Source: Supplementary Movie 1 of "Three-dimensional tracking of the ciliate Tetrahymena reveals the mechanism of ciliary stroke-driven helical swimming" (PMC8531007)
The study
The authors track fluorescent beads taken up by the ciliate Tetrahymena, a transparent, cilia-covered single cell about 50 µm long, to measure how it swims in three dimensions, normally and after calcium stimulation.

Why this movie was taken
It is the conventional view, for comparison with the 3D tracking. Tetrahymena thermophila (the paper's strain is SB 255) is filmed swimming freely with an ordinary optical microscope focused on one plane. It is a single greyscale panel with no fluorescent marker or colour code; no calcium stimulus is mentioned for this movie. The supplement gives 22 ms between images, about 7.8 s, played at half speed; the file has 232 frames, which does not fit these figures exactly, so the total real time is unsure. No clock is printed. Scale bar 50 µm; the field is about 277 µm wide. The paper does not identify the other specks and blurred spots in the field.

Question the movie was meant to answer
How does a cell move as it crosses the field, and how much of its 3D path can be judged from one focal plane?

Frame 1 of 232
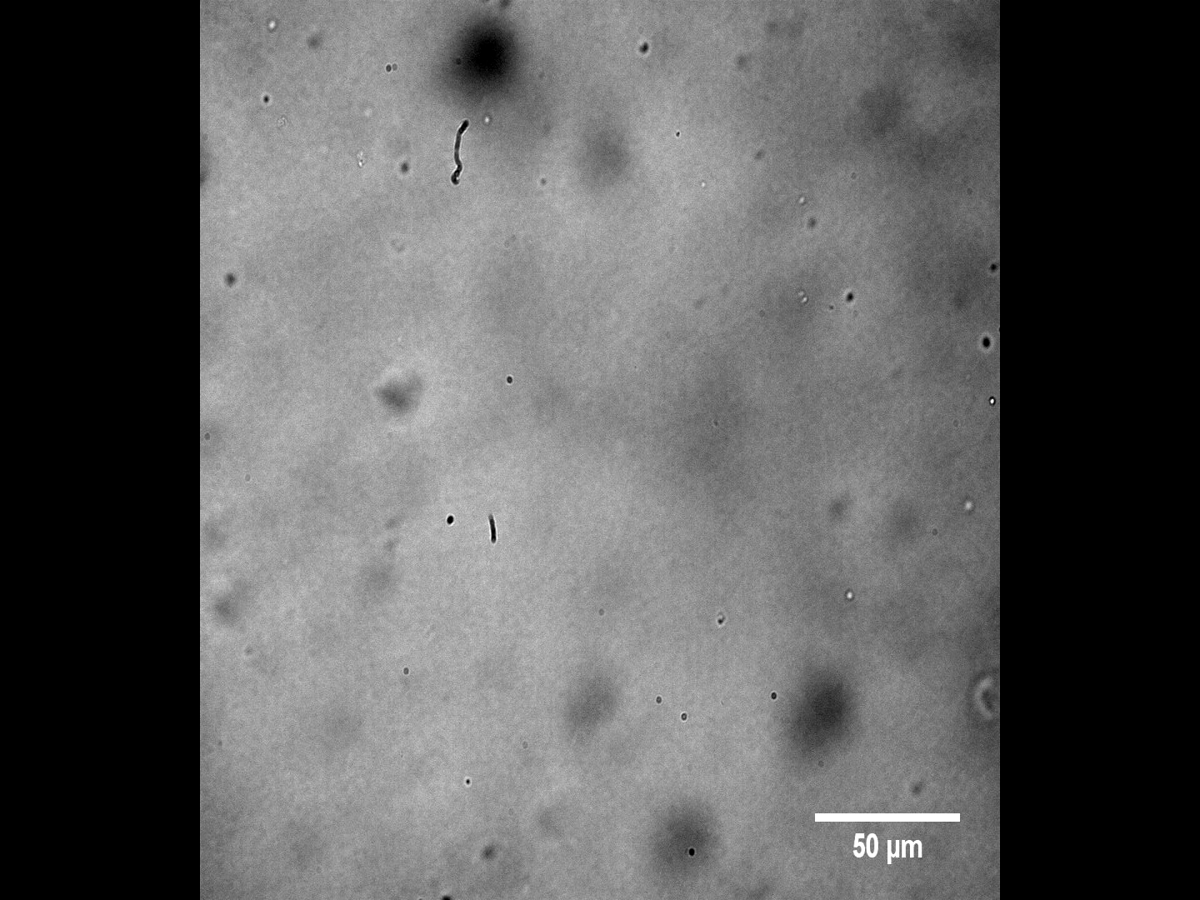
Tetrahymena is a single cell that swims by beating hundreds of cilia, set in lengthwise rows along a pear-shaped body with the mouth near the front. From other work, axonemal dyneins slide microtubules to bend each cilium, and neighbouring cilia beat slightly out of phase, so waves of beating travel over the surface. Because the power stroke is oblique to the body axis, the cell usually rolls as it advances and traces a helix. At this scale viscosity dominates and the cell cannot coast, so each change in its path should reflect ciliary force, fluid flow or contact. Calcium entering the cilia can alter or reverse the beat, but no stimulus is mentioned here.

The movie asks how much of that three-dimensional motion one focal plane can reveal. At the start no recognisable Tetrahymena lies in focus: nothing sharp has a ciliate's outline of about 50 µm. The crisp dots and two thin filaments are far too slender and remain unidentified; they could be bacteria, debris or dirt in the optics. The broad dark blurs could be cells or particles above or below the plane, but a still image cannot tell. Swimming, direction and rolling therefore cannot yet be judged.

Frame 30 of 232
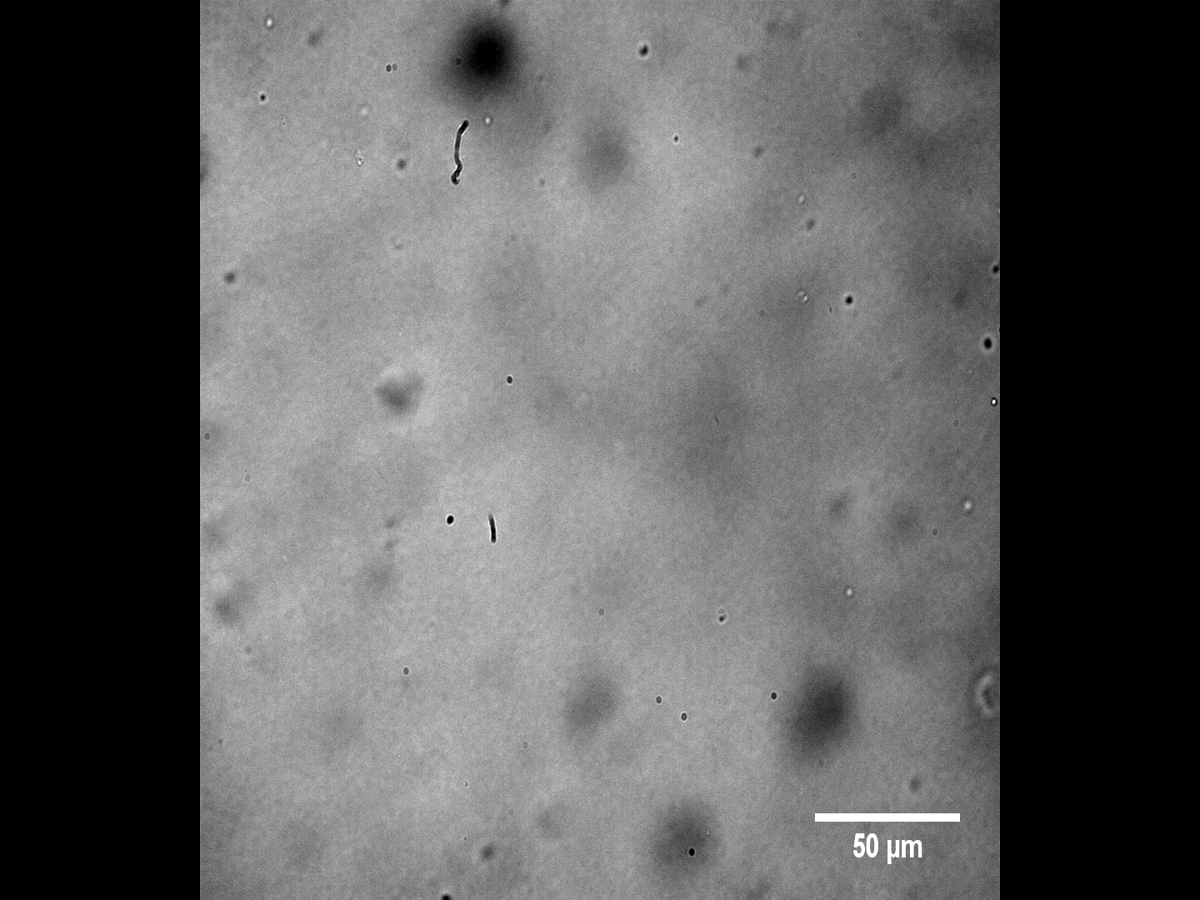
No Tetrahymena swims through the focal plane during this interval, so the movie still gives no evidence about ciliary beating, direction or rolling. Swimming Tetrahymena typically cover hundreds of micrometres per second. If the file spans the stated 7.8 s, about 1 s has passed, enough for a cell to cross this field.

Against that pace, the broad dark blurs keep their place, shape and darkness, which weakens the earlier suggestion that they are cells: freely swimming ones are unlikely, while stationary cells, settled material or dirt in the optics remain possible. Both filaments and several sharp dots are equally fixed.

Other specks shift by only about a micrometre, in directions that differ across the field, and one low in the field fades, probably by leaving focus. Brownian motion or weak fluid flow could explain this, without self-propulsion. These slow specks and fixed marks provide a baseline for recognising a cell driven by its cilia.

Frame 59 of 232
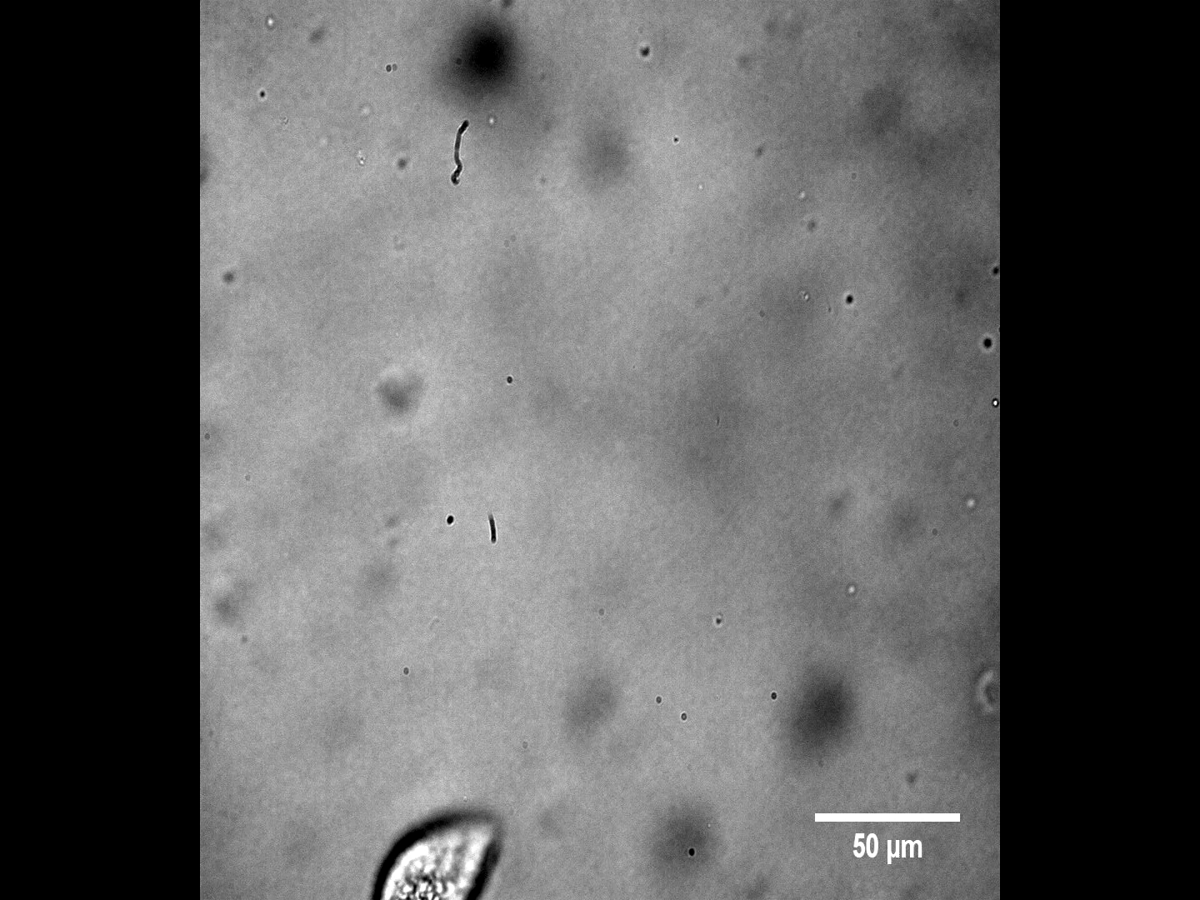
A Tetrahymena cell now enters from below, probably propelled by cilia along its body surface. Its advancing end appears by frame 46-47 and climbs diagonally, with the front edge travelling about 23 µm between frames 49 and 59. At the stated timing that is very roughly 70 µm/s, far beyond the micrometre-scale drift of the specks, so flow alone is an unlikely cause. If the quoted 7.8 s describes half-speed playback, the true speed is twice this. Any motion through the focal plane is missing from either estimate.

The visible body is already about 30 µm wide, but its edge is a broad dark band several micrometres thick and its interior is blurred, so the cell probably lies off the focal plane. Pale lengthwise streaks show behind the blunt front around frames 55-58; they could be part of the ciliary pattern near the mouth, though no oral structure is resolved. Individual cilia are not resolved either, and with the rear still out of view rolling cannot be judged.

A small speck ahead shifts about 3 µm toward the approaching cell, then fades. Ciliary currents might draw it in, but ordinary drift remains possible.

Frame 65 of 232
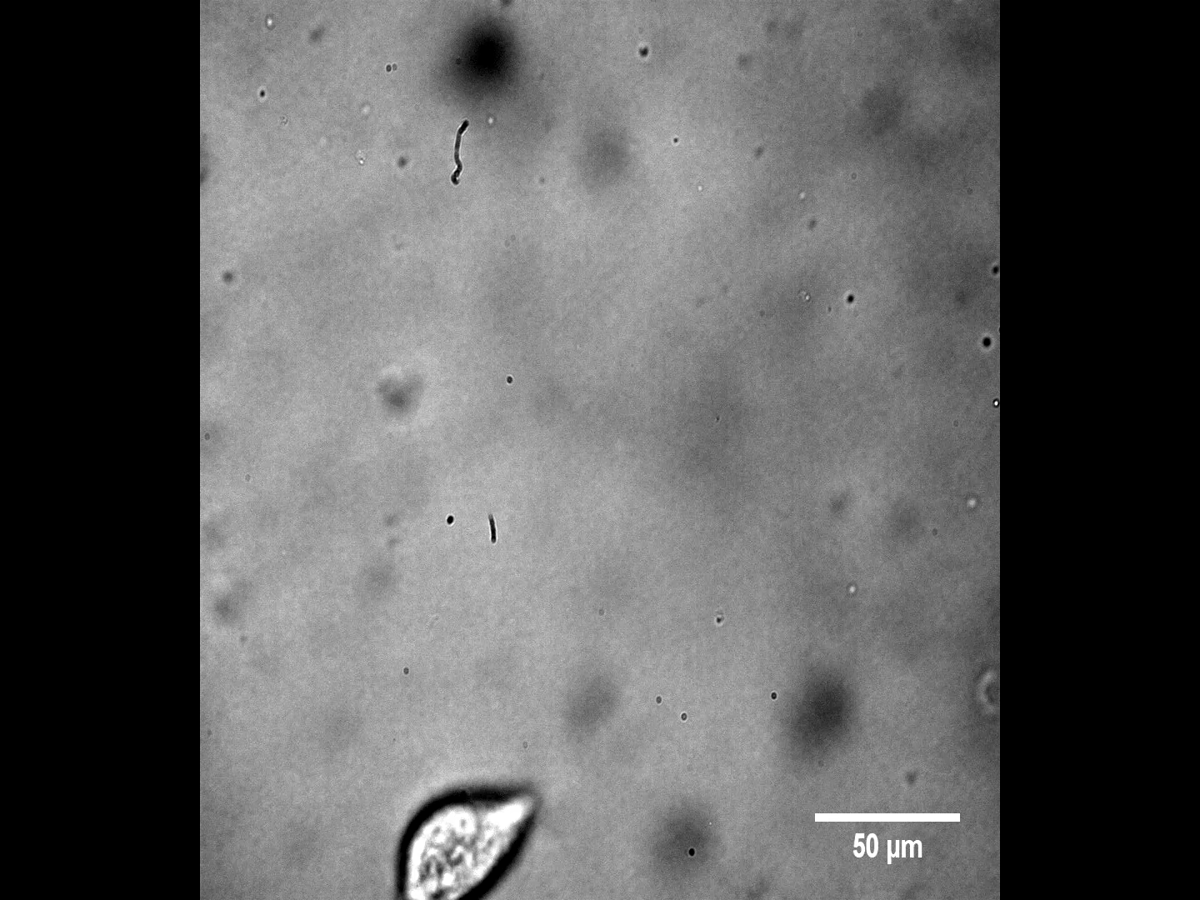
The Tetrahymena cell keeps swimming with its narrow end forward and roughly along its long axis. Sustained ciliary thrust, without reversal, is the likely cause. The tip advances about 13 µm in six frames, roughly 65 µm/s at the stated timing, close to the earlier estimate and with no visible pause.

As the cell advances, its blunt, streaked front takes on a sharply pointed profile with one hollowed flank. Rolling of an asymmetrical front, perhaps bringing the depression around the mouth into profile, would do this and fits helical swimming. A slight tilt, a shift in focus or bending could also explain it, and six frames do not show a full turn. The interior still shows only coarse blotches behind a thick dark rim, so the cell remains off focus and vacuoles cannot be told from blurred granules.

The speck ahead of the cell changes from bright to dark, so it probably moves through focus. It drifts only about 1 µm away from the cell before the upper edge overtakes it, and does not continue the earlier inward shift. It may lie at another depth, so it neither confirms nor rules out ciliary currents. The rear remains out of view.

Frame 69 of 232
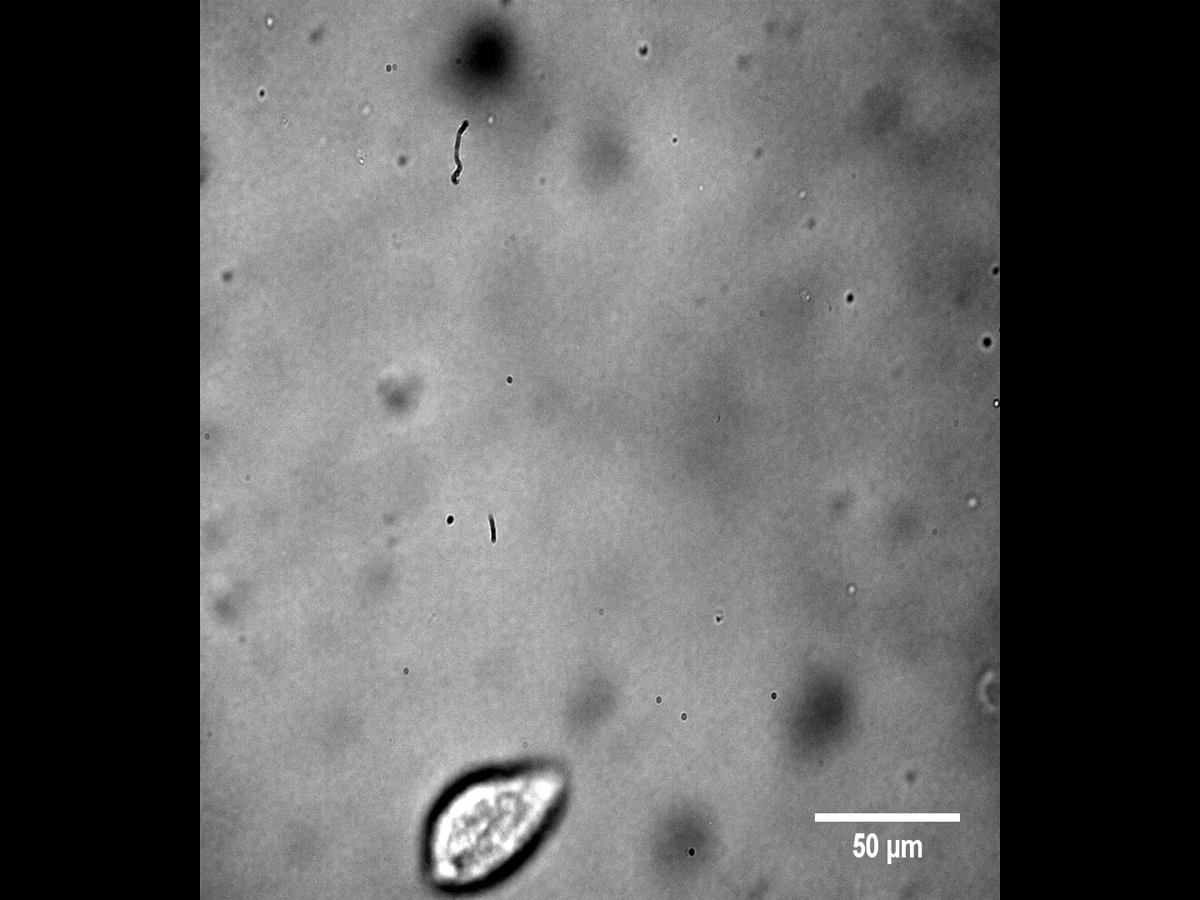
The Tetrahymena cell keeps swimming steadily, narrow end first, and its whole body is now in view. The tip advances about 10 µm in four frames, roughly 75 µm/s at the stated timing, so ciliary thrust probably continues unchanged. With its rounded rear visible, the cell measures about 60 by 35 µm including its thick dark optical rim, consistent with Tetrahymena's pear shape. The blurred interior and broad rim show that it still swims off the focal plane, which also enlarges the outline.

The hollowed, sharply pointed front fills out and becomes blunter, and the blotches inside change pattern. Rolling would bring a different side of the asymmetrical front and other organelles into view, so this modestly supports the earlier suggestion. A change in depth could do the same, and no single organelle can be followed around the body.

A faint dot stays put as the front comes within a few micrometres, but it has not moved since the movie began. It is probably on the glass or in the optics and says nothing about ciliary currents.

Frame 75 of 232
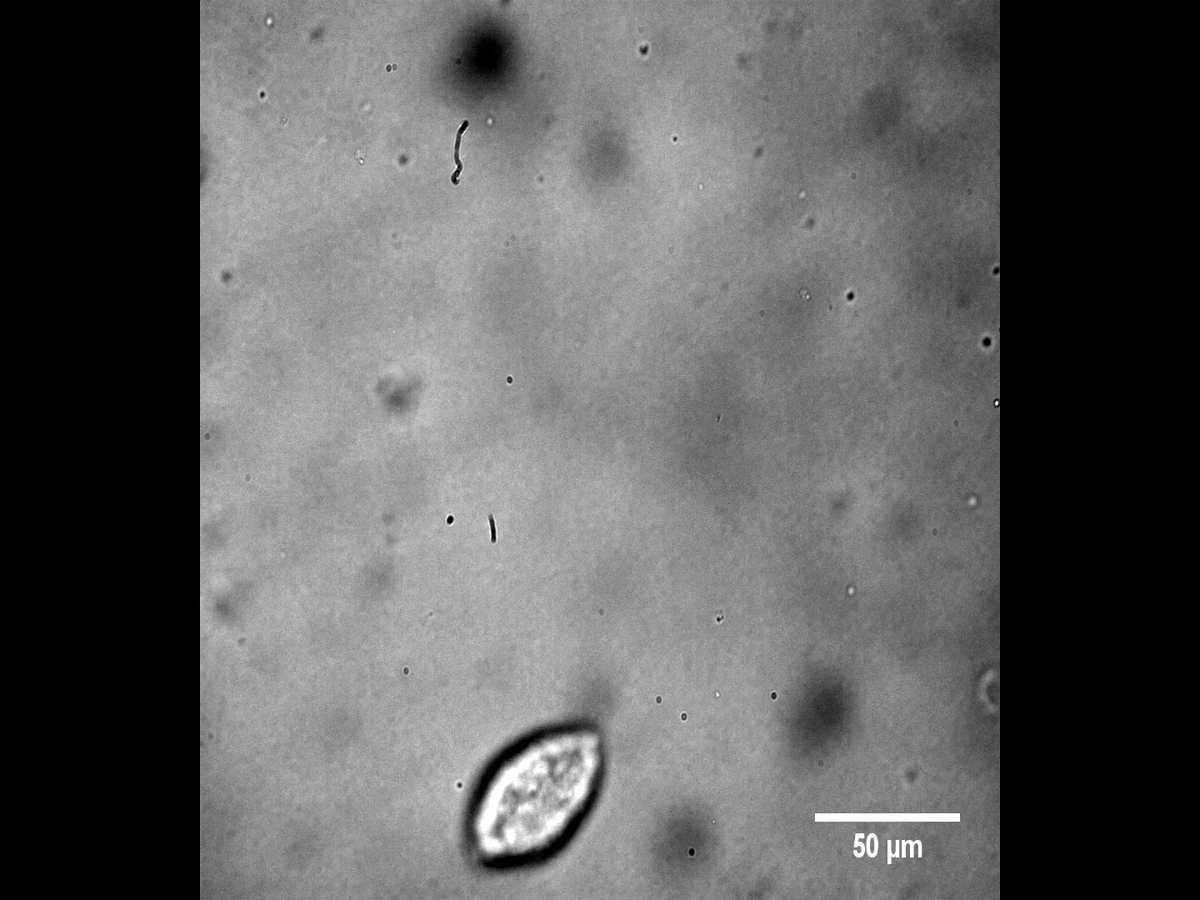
The Tetrahymena cell keeps swimming forward while its body axis swings. Its midpoint advances about 15 µm in six frames, roughly 75 µm/s at the stated timing, so ciliary thrust appears steady. The axis steepens gradually by about 8-9° in the same period, with the front swinging away from its earlier heading, while the path bends less. Ciliary thrust along an oblique direction, which makes a swimming cell trace a helix, would produce this wobble, but a gentle turn or a tilt in depth would look the same.

The lopsided, one-sided front becomes a nearly symmetrical spindle. This again fits rolling, though still without a full turn or a trackable organelle.

A dark speck emerges behind the rear edge, probably the one the cell had overtaken, only 2-3 µm from where it was covered. The cell therefore passed above or below it without carrying it along. The front also begins to overlap a stationary blur without slowing or recoiling, suggesting the blur is no obstacle at the cell's depth.

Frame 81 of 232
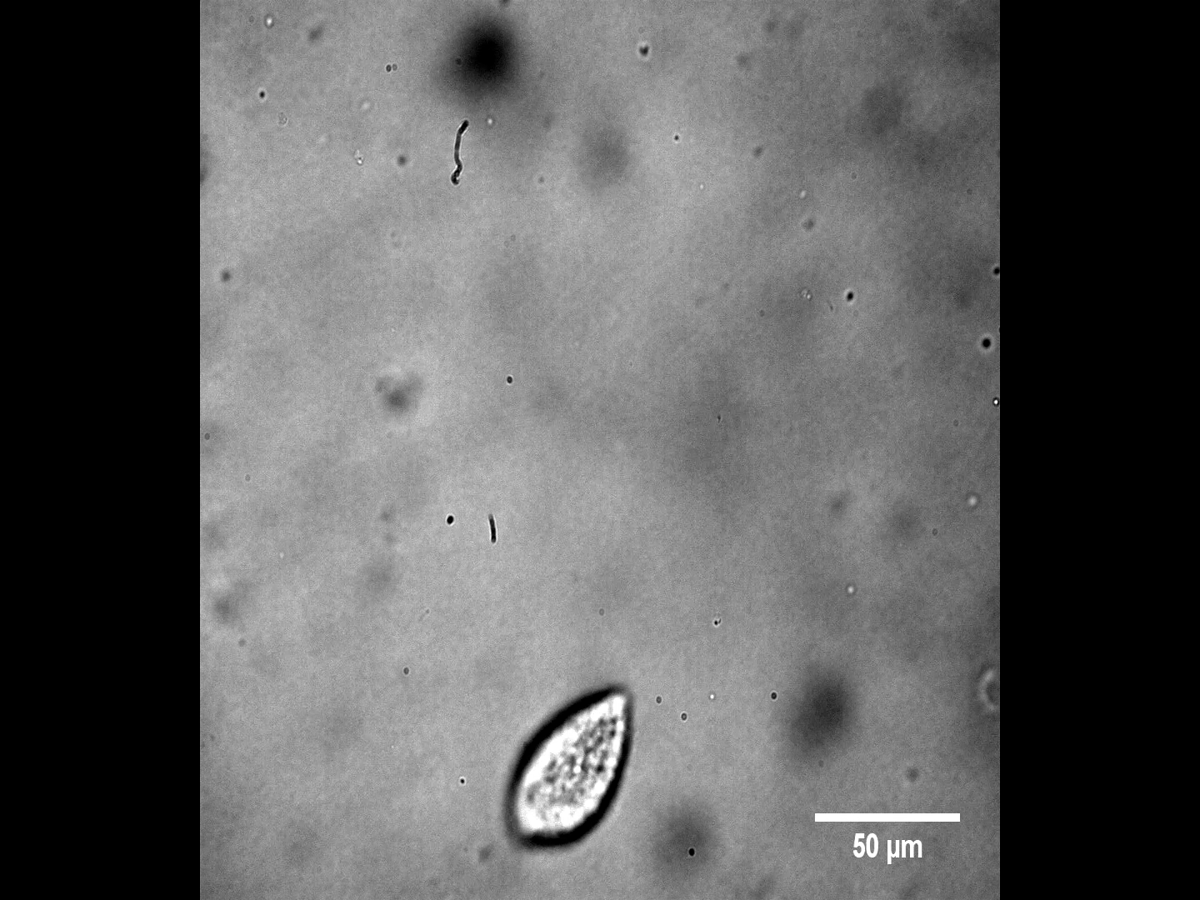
The Tetrahymena cell keeps swimming forward, and its long axis now swings faster than its path. Its midpoint advances about 15 µm in six frames, roughly 75 µm/s at the stated timing and unchanged from before. The axis steepens by about 12°, while the line of travel steepens by only about 6°, leaving the axis about 8° steeper than the path. With no coasting at this scale, the cilia probably keep turning the body and the path follows, as expected in helical swimming; a simple curving turn would also look like this.

The symmetrical spindle becomes a lopsided teardrop with one straighter flank, and granules begin to sharpen inside. The front's return to asymmetry favours rolling over a one-way tilt, but still does not prove a full turn.

The front passes across the stationary blur without deflection, confirming that it is no obstacle. The speck behind shifts about 1.5 µm in the cell's direction; a weak wake is possible, but specks elsewhere drift as far.

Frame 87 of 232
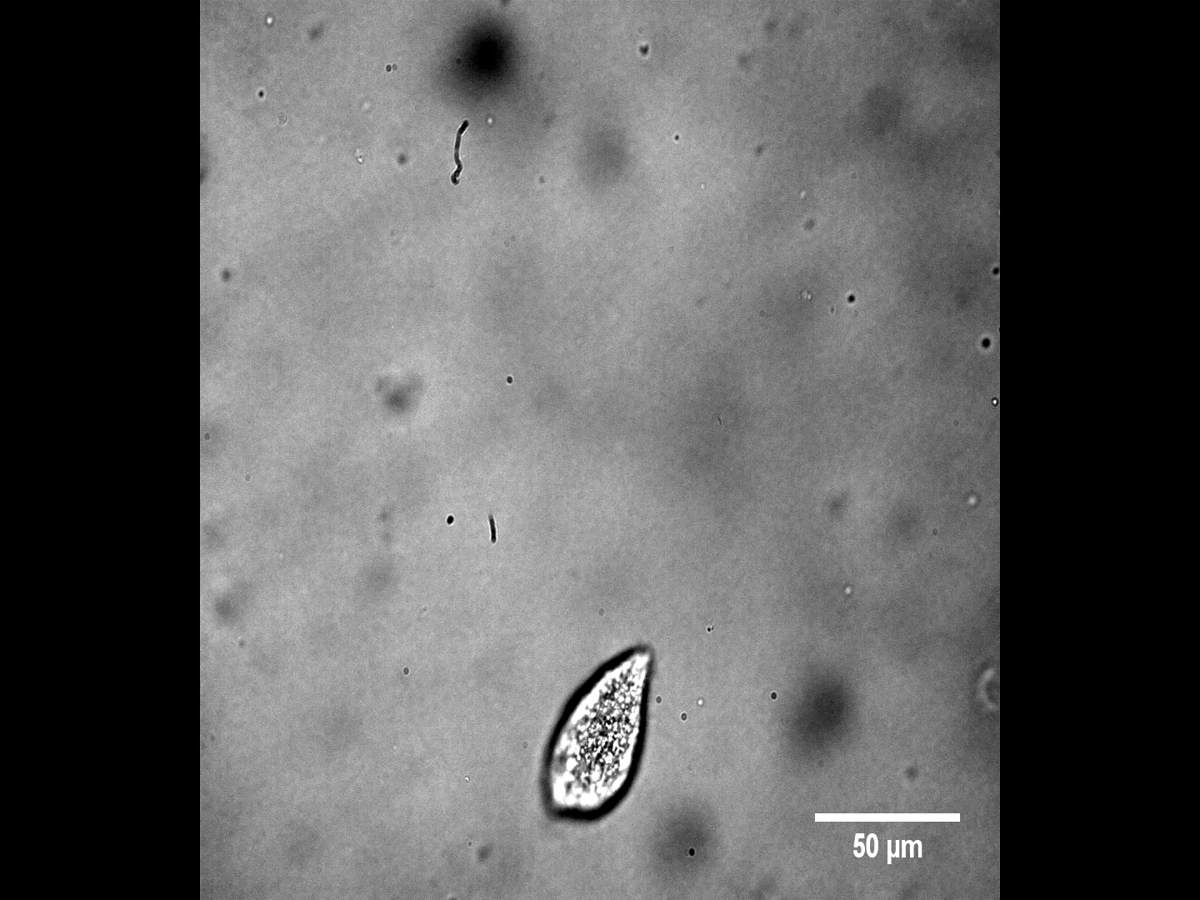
The Tetrahymena cell's ciliary beating now probably also shows in the water around it. Two free specks ahead of and beside the front, about 20 µm away, move steadily about 2.5-4 µm toward the cell, against its direction of travel. Brownian motion should shift micrometre-sized particles less in about 0.2 s, and distant specks move well under 1 µm, so an inward current is likely. A third, behind, shifts about 2 µm toward the cell and fades, probably leaving focus. Two nearby dots do not move at all, possibly because they are on glass or in the optics.

Swimming continues at roughly 65 µm/s in projection at the stated timing. The axis steepens another 12-13°, and the path now bends the same way, about 6-10° behind it. A heading that the body leads and the path follows fits the weaving track of a helix or a continuing turn. The outline narrows by 4-5 µm without clearly shortening, and fine granules sharpen while background filaments stay sharp. The cell, not the microscope, is therefore rolling or changing depth, probably coming closer to the focal plane.

